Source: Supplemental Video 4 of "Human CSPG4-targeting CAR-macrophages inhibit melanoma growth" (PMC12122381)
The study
The authors put CARs into human macrophages made from donor blood monocytes. The receptor is aimed at CSPG4, a surface protein of melanoma cells, and carries an FcRγ signalling domain. They test how these cells interact with melanoma cells in flat culture, in 3D spheroids and in mice.

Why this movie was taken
It belongs to the 3D spheroid growth assay. A375 human melanoma cells were grown for 72 h into a spheroid in low-attachment U-bottom wells, then macrophages were added (15,000 per well in the methods). Left panel: control macrophages expressing GFP alone (CAR-M GFP). Right panel: macrophages with the CSPG4-targeting CAR. Magenta is H2B-mCherry, a nuclear marker in the melanoma cells; green is GFP in the transduced macrophages. Incucyte imaging, 10x objective, every 8 h for about 10 days; printed clock 0d 8h 0m to 9d 4h 32m; played at 7 fps. No scale bar. Whether a CD47-blocking or control antibody was present is not stated for this movie.

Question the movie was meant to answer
Where are the two kinds of macrophages relative to the melanoma spheroid over time?

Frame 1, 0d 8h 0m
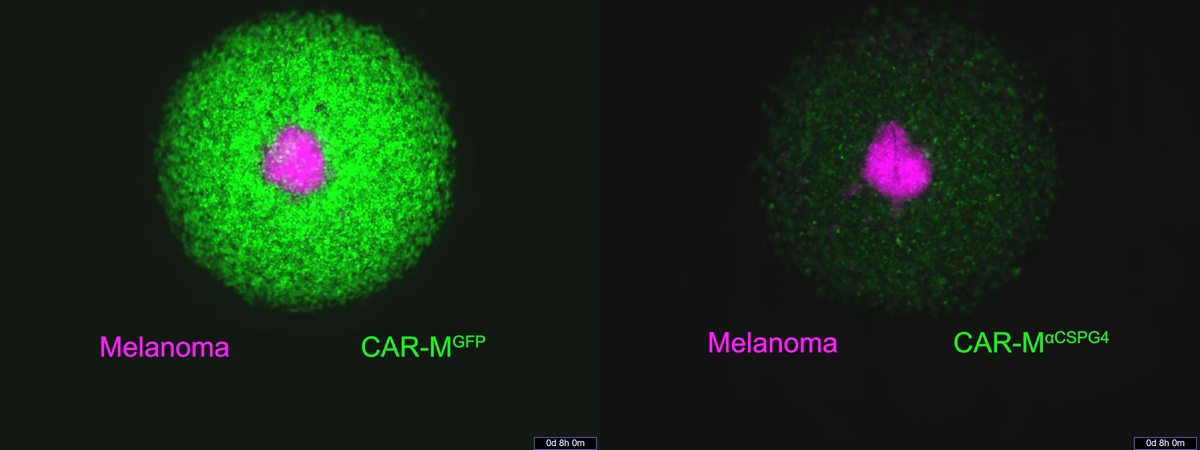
Each well holds a miniature tumour and a surrounding population of macrophages that can crawl, adhere and engulf. The A375 cells have cohered into a compact spheroid, marked by H2B-mCherry in their nuclei. In spheroids generally, cadherin contacts hold cells together, and the outer layers, best supplied with oxygen and nutrients, divide most. CSPG4 binding should cluster the CAR, and its FcRγ tail is known to recruit Syk, driving the actin remodelling behind adhesion and phagocytosis; melanoma CD47 can restrain this through SIRPα on the macrophage. Macrophages with GFP alone lack that antigen-specific trigger, so the comparison asks whether CSPG4 recognition changes where macrophages gather and how the tumour grows.

At 8 h both populations are still dispersed across the well floor around a single, slightly irregular spheroid, with no dense cuff at either tumour edge. Some control macrophages overlap the spheroid, but this widefield view cannot separate cells lying above or below it from cells inside. A few melanoma cells lie just outside the CAR-well spheroid, probably loosely attached or never incorporated. The CAR macrophages' GFP is much dimmer, perhaps from weaker reporter expression or fewer transduced cells, so brightness cannot be read as macrophage number. Neither well yet shows clear recruitment or killing.

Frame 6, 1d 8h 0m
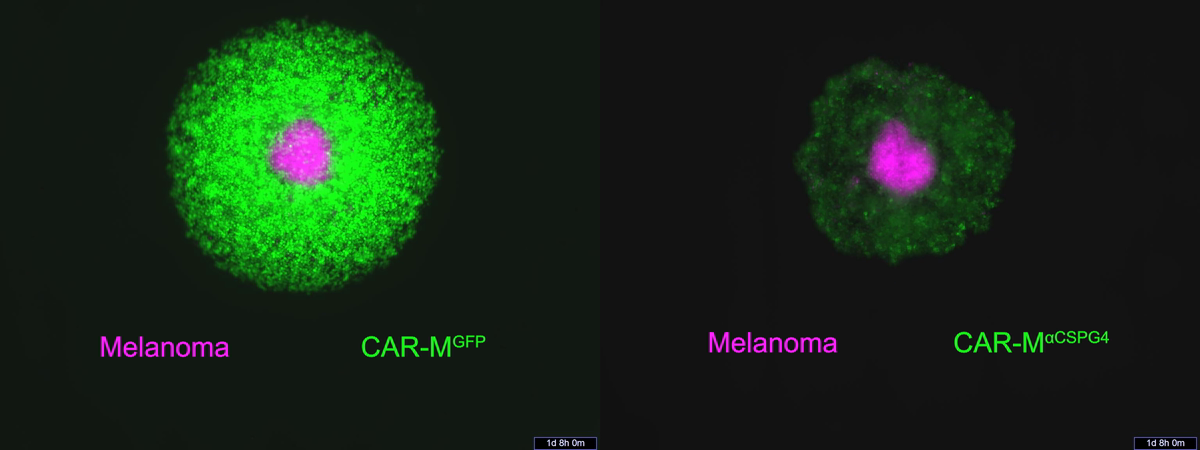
The macrophages are drawing together into cohesive sheets around each tumour, and the CAR population does so much further. Its footprint falls to roughly half its starting area and is still shrinking at 32 h, whereas the control sheet loses under a fifth, mostly early on. Both margins turn scalloped as they retreat, and CAR macrophages gather into small clumps, which suggests cells gripping neighbours and pulling with actomyosin, helped by the non-adhesive, sloping well.

CAR binding to CSPG4 needs contact, so it cannot directly pull in macrophages at the distant rim. Contact-activated cells might release chemokines, as FcRγ CAR macrophages do when they meet antigen-bearing lymphoma cells (PMC9688246), or become stickier; tonic CAR signalling or a difference between the cell preparations could also explain the faster compaction. Mean CAR-macrophage GFP nearly doubles while the well's total stays constant, so the same cells are crowding together rather than making more reporter.

Both melanoma cores keep nearly the same size and H2B-mCherry signal, so neither clear growth nor killing is evident. Fewer stray melanoma cells show beside the CAR-well spheroid, but incorporation, covering or engulfment could each explain that.

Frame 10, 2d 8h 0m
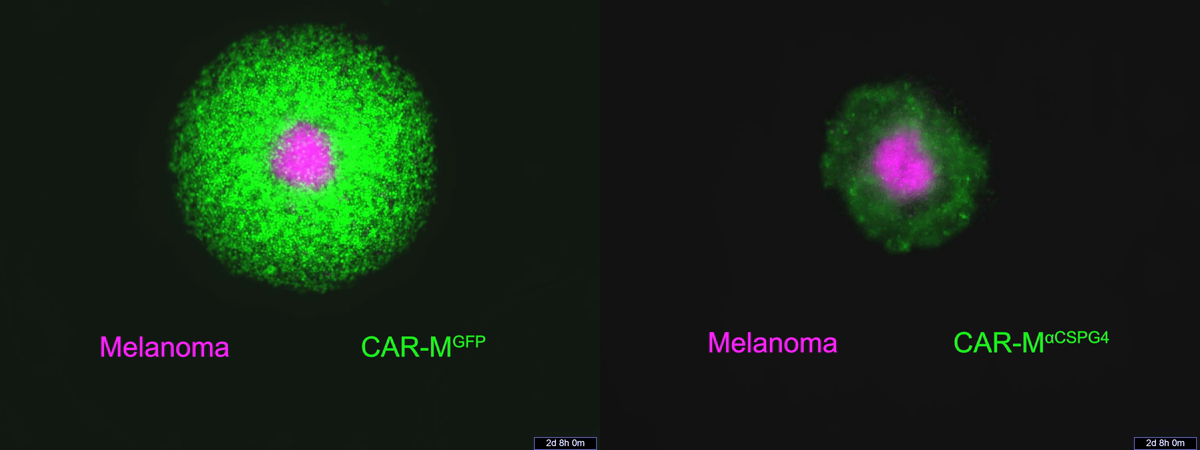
The CAR macrophages keep pulling in as one cohesive mass, losing about another third of their footprint at a steady pace, while the control sheet shrinks only about 5%. Their margin becomes rounder, and the granular GFP merges into a hazier, brighter collar, which suggests cells piling up and pressing together in depth. A tissue that rounds up this way is probably minimising its free edge through cell-cell adhesion and actomyosin tension. A few faint specks outside one stretch of the retreating margin may be cells left behind.

The collar now reaches the melanoma: GFP on or over the CAR-well tumour nearly doubles, to about a fifth of the well's total, and is strongest along the tumour edge. Out-of-focus light from a thicker collar could supply part of it. The tumour's projecting lobe blunts, perhaps squeezed or remodelled by the collar, but the notch beside it remains. Its edge blurs, as lifting or covering would do, while its total H2B-mCherry holds steady, so there is no sign of killing.

More control macrophages overlap their tumour as bright points, so close association does not require the CAR. That tumour is, at most, slightly larger.

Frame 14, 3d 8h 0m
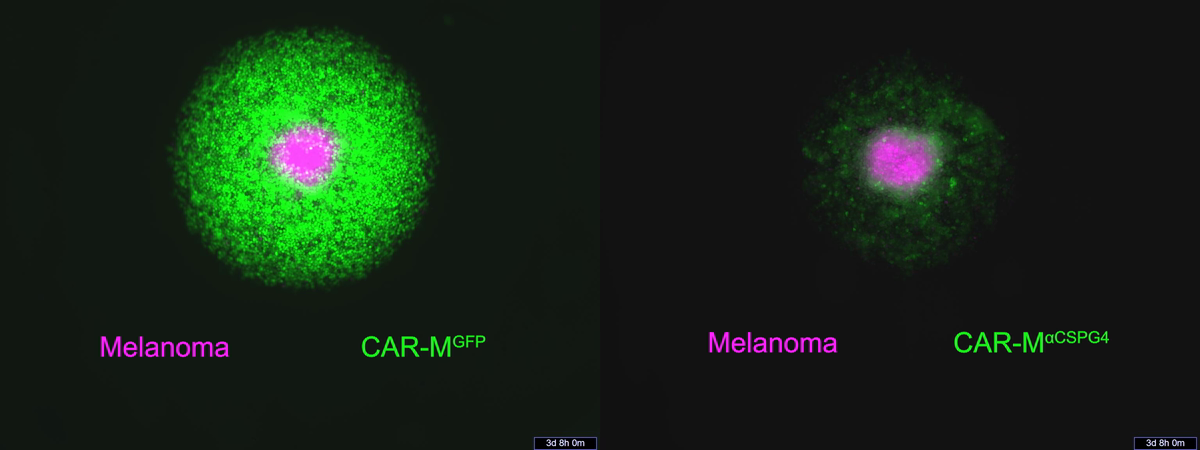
The CAR macrophage collar stops contracting and comes apart. Its margin frays by 2d 16h, gaps open by 3d 0h, and by 3d 8h separate cells and small clumps occupy about 1.4 times the previous footprint. Outward movement over hours suggests that macrophages lost adhesion or tension and crawled or relaxed back out. Between 3d 0h and 3d 8h both tumours also turn abruptly, which points to a shared disturbance such as plate handling or feeding. That could have hastened the dispersal, but the fraying had already begun. Dimmer GFP in the outer zone mostly fits thinning, since the well's total falls by less than a tenth.

Some CAR macrophages probably stay on the melanoma: a hazy GFP rim now surrounds and overlaps its edge, and roughly a quarter of the well's GFP lies there. CSPG4 binding could hold them, but the control tumour also gains a sharp rim of macrophages while its sheet barely changes, so contact alone does not demonstrate CAR action.

The CAR-well tumour is reoriented rather than rounder, staying as elongated and about as large as before. The control tumour's H2B-mCherry rises by nearly a tenth while the CAR-well tumour's dips slightly: a first, small divergence in melanoma growth.

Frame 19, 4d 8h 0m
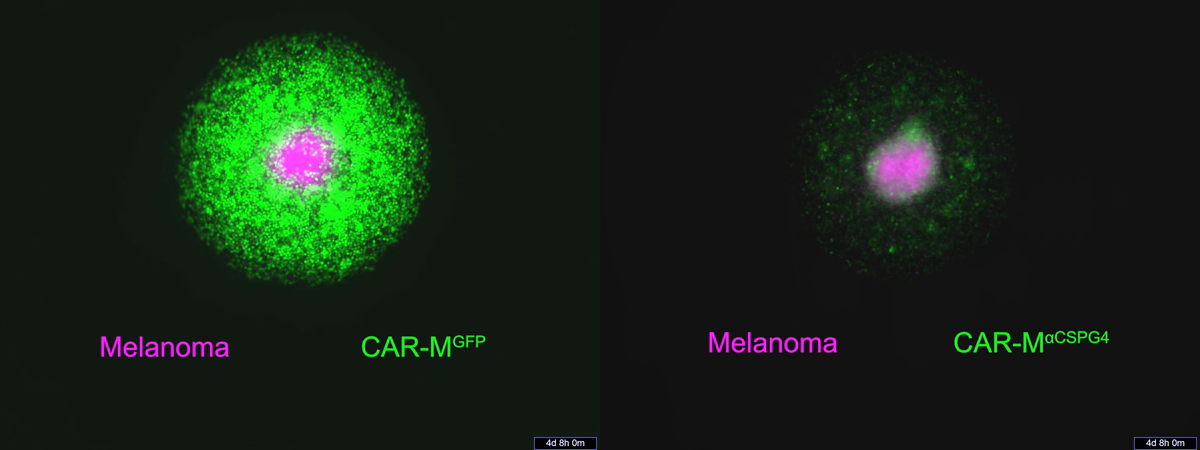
The CAR macrophages now separate into two populations: a thinning outer scatter and a group that accumulates on the melanoma. The outer field spreads about a tenth further but loses nearly a fifth of its GFP, leaving specks and small clumps. Over the same day GFP on the tumour rises by about a fifth, offsetting roughly half of that loss, so movement onto the tumour probably contributes alongside some cell death or reporter loss. GFP over the tumour's centre now exceeds that of the outer field.

The hazy rim also gathers into a GFP cap on one side by 4d 0h. The cap and the pattern of melanoma nuclei turn together through roughly 45 degrees during this day, as expected if the cap is attached to the spheroid. CSPG4 binding could anchor it, though mutual adhesion would also hold a clump together.

That tumour looks paler mainly because macrophage GFP now overlaps it; its H2B-mCherry falls only about 5%, which covering, defocus or early melanoma loss could explain. The control sheet stays dense and contracts by less than a tenth, and its macrophages dot more of the tumour's ragged edge. The control tumour keeps growing slowly, its H2B-mCherry rising by a further 8%.

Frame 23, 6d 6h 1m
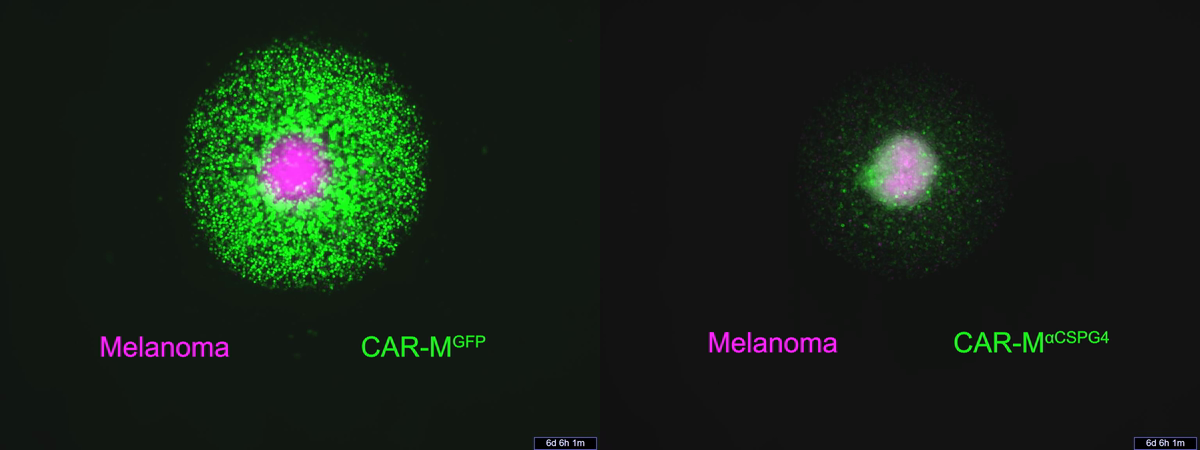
The control macrophage sheet now loosens, as the CAR collar did earlier, so dispersal is not peculiar to CAR cells. It was still dense at 5d 0h; by 6d 6h its macrophages stand apart as rounded cells and small clumps across nearly the same footprint. They have probably lost mutual adhesion, or some have died, but no images cover the 30 h between. Both tumours turn and both fields sharpen across that gap, so handling or refocusing probably contributed. Fewer control macrophages now overlap the tumour's centre, leaving a rim around a strongly H2B-mCherry-positive core whose area is slightly larger.

In the CAR well, GFP over the tumour rises by about 40%, to nearly half the well's total, and covers its whole outline. Its H2B-mCherry falls by nearly a tenth and is strongest in uneven inner patches. That fits macrophages covering or entering the tumour, and perhaps melanoma loss, though its outline hardly shrinks. The GFP cap sits about a quarter turn away and is brighter. It turned with the melanoma nuclei up to 5d 0h, but the two patterns no longer match across the gap, so the spheroid may have rolled with its cap or macrophages may have regrouped. The outer CAR macrophages remain sparse, and their field draws in by about a seventh.

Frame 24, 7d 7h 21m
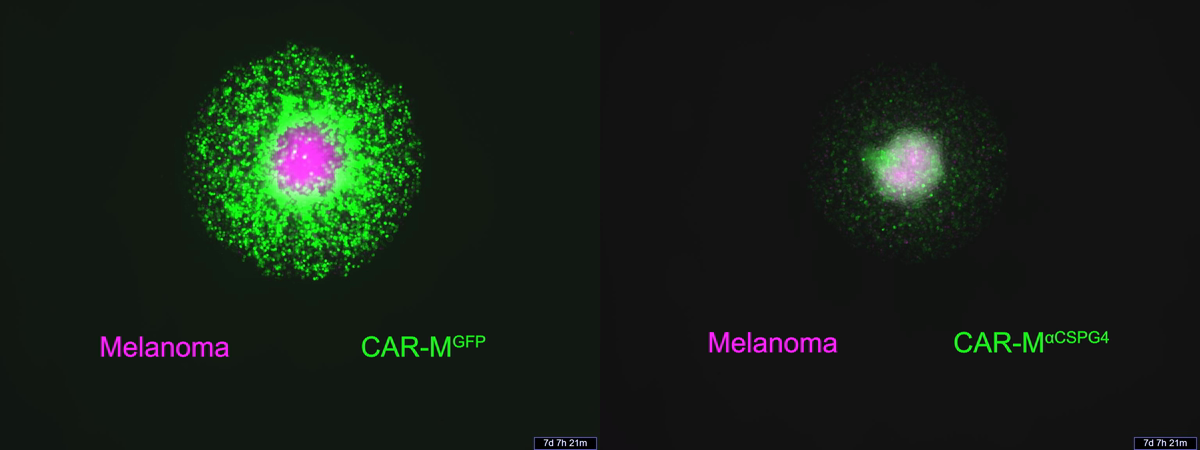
The control macrophages regroup around their tumour: a dense, nearly continuous GFP collar now encloses the melanoma, while the outer field thins into separate cells and small clumps and its footprint shrinks by about an eighth. Inward crawling and renewed adhesion between macrophages would explain both changes, perhaps guided by tumour-derived chemoattractants or helped by the sloping well. It also argues against widespread death as the main cause of the earlier loosening, although the outer field loses about a fifth of its GFP and some cells there may have died.

The melanoma inside that collar is growing: its H2B-mCherry rises by about a tenth and its outline widens, while its edge becomes more ragged and dotted with bright macrophages. Surrounding macrophages without the CAR therefore do not stop it from enlarging.

The CAR-well tumour does not grow. Its total H2B-mCherry is unchanged since 6d 6h, and it looks paler because macrophage GFP over it becomes slightly brighter. Continued covering or infiltration would fit; no further melanoma loss is detectable in this interval. The GFP cap persists on the same flank and is more spread out; it and the nuclear pattern turn back together by 20 to 25 degrees, which supports an attached cluster. The outer CAR macrophages stay sparse.

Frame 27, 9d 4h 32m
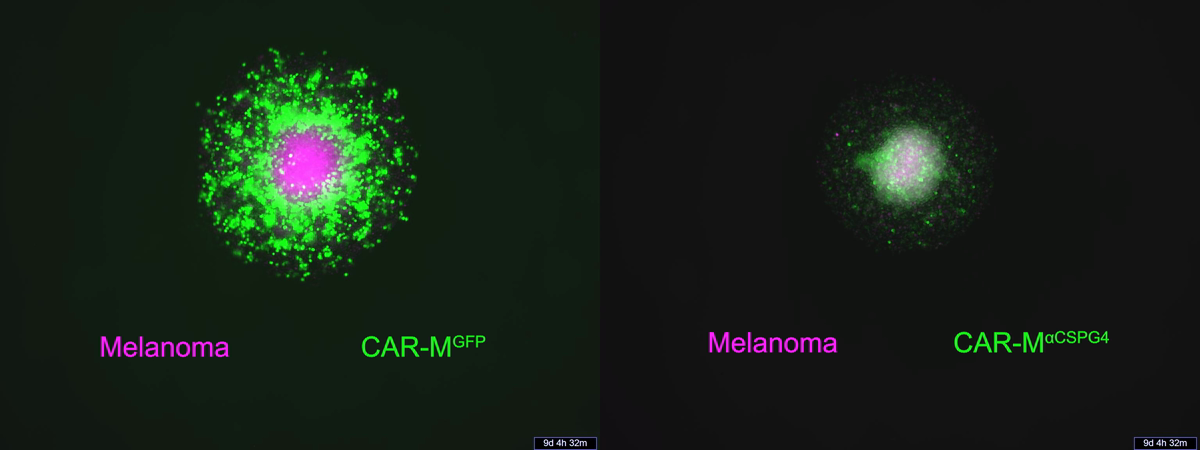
The control macrophages keep aggregating: outer cells gather into coarser clumps with widening gaps, first evident at 8d 2h, while the collar persists around the tumour. Mutual adhesion and short-range crawling probably drive this, but the sparser outer GFP also allows some death or reporter loss. Faint mCherry-channel specks in the gaps could be melanoma debris, escaped cells or autofluorescent, GFP-poor macrophages. Their tumour becomes rounder and keeps growing: its H2B-mCherry rises by another eighth or so and its area by about a tenth.

The CAR-well tumour does not follow. Its total H2B-mCherry stays about level, but the brightest inner patches fade into a weak, even glow beneath GFP haze and bright points, as expected if melanoma nuclei are thinned, dispersed or covered. The GFP cap broadens, then narrows into a short tongue on the same flank, suggesting an anchored cluster that reshapes. The sparse outer field draws in by nearly a fifth.

By the end, both macrophage types sit at the melanoma, but only the CAR well shows GFP over the whole tumour, and about half of that well's GFP lies there. Since the start, H2B-mCherry has risen by about half in the control tumour and fallen by about a fifth in the CAR-well tumour. That fits restrained growth with some melanoma loss; dimming by overlying macrophages could explain part of the fall, so killing remains unproven.

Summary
Macrophages can adhere, crawl and engulf. Contact with CSPG4 should cluster the CAR and, through FcRγ and Syk, strengthen these behaviours. At 8 h both populations lie dispersed around a compact melanoma spheroid. The CAR macrophages then contract to a third of their footprint by 2d 8h, probably through mutual adhesion and actomyosin tension, while the control sheet draws in much less. The CAR collar frays from 2d 16h and disperses by 3d 8h. Some of its cells stay on the tumour and form a cap by 4d 0h. GFP on the tumour rises throughout, from about 4% of the well's total to about half.

The control sheet is still dense at 5d 0h, loosens by 6d 6h, forms a collar at the tumour by 7d 7h and ends as a collar with coarse outer clumps. Its melanoma grows: H2B-mCherry rises by about half and area by about 40%, mostly after 2d 8h. The CAR-well melanoma does not grow; its outline ends about a tenth smaller and its H2B-mCherry falls by about a fifth, mostly between 2d 8h and 6d 6h.

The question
The movie largely answers this in projection. Control macrophages mostly surround the melanoma: from 3d 8h they rim and dot its edge, and a collar remains at 9d 4h, while the centre stays poor in GFP. CAR macrophages contract around the tumour by 2d 8h, then divide into a sparse outer field and a tumour-associated group. GFP over the tumour's centre exceeds that of the outer field by 4d 0h and covers the whole tumour from 6d 6h. Association therefore does not need the CAR, but extensive overlap appears only with it. Widefield projection cannot distinguish surface coating from infiltration; the paper's confocal stack of another A375 spheroid shows CAR macrophages among its melanoma cells, so entry is plausible here. One well per condition, unequal GFP brightness and unstated CD47 blockade prevent firm attribution to CSPG4 recognition.

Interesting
1. CAR macrophages contract, then disperse within a day; controls loosen days later. Activation might raise adhesion and tension only transiently. I am confident of the sequence, not of its cause: both tumours turn abruptly between 3d 0h and 3d 8h and again between 5d 0h and 6d 6h, suggesting shared handling, although the CAR collar frayed before the first turn. Test undisturbed replicate wells, a signalling-dead CAR, CSPG4-null melanoma, and myosin or Syk inhibition.

2. The CAR macrophage cap persists from 4d 0h and ends as a tongue at 9d 4h. In most intervals it turns with the pattern of melanoma nuclei, including about 45 degrees from 3d 8h to 4d 8h, so it is probably attached to a rotating spheroid. Only the gap before 6d 6h leaves room for regrouping. What holds it, CSPG4 binding or mutual adhesion, is a guess. Track sparsely labelled macrophages and melanoma nuclei by light-sheet imaging.

3. The two melanomas diverge in H2B-mCherry. Bleaching alone would not make one rise and the other fall. Restrained growth with melanoma loss would fit: in another study, FcRγ CAR macrophages nibbled target cells far more often than they ate them whole and still reduced their number over 44 h (PMC6008046). Dimming by overlying macrophages remains possible. The divergence is clear in these two wells, its cause uncertain. Compare cleared 3D spheroids, death markers and dissociated cell counts, including unlabelled-macrophage and tumour-only controls.

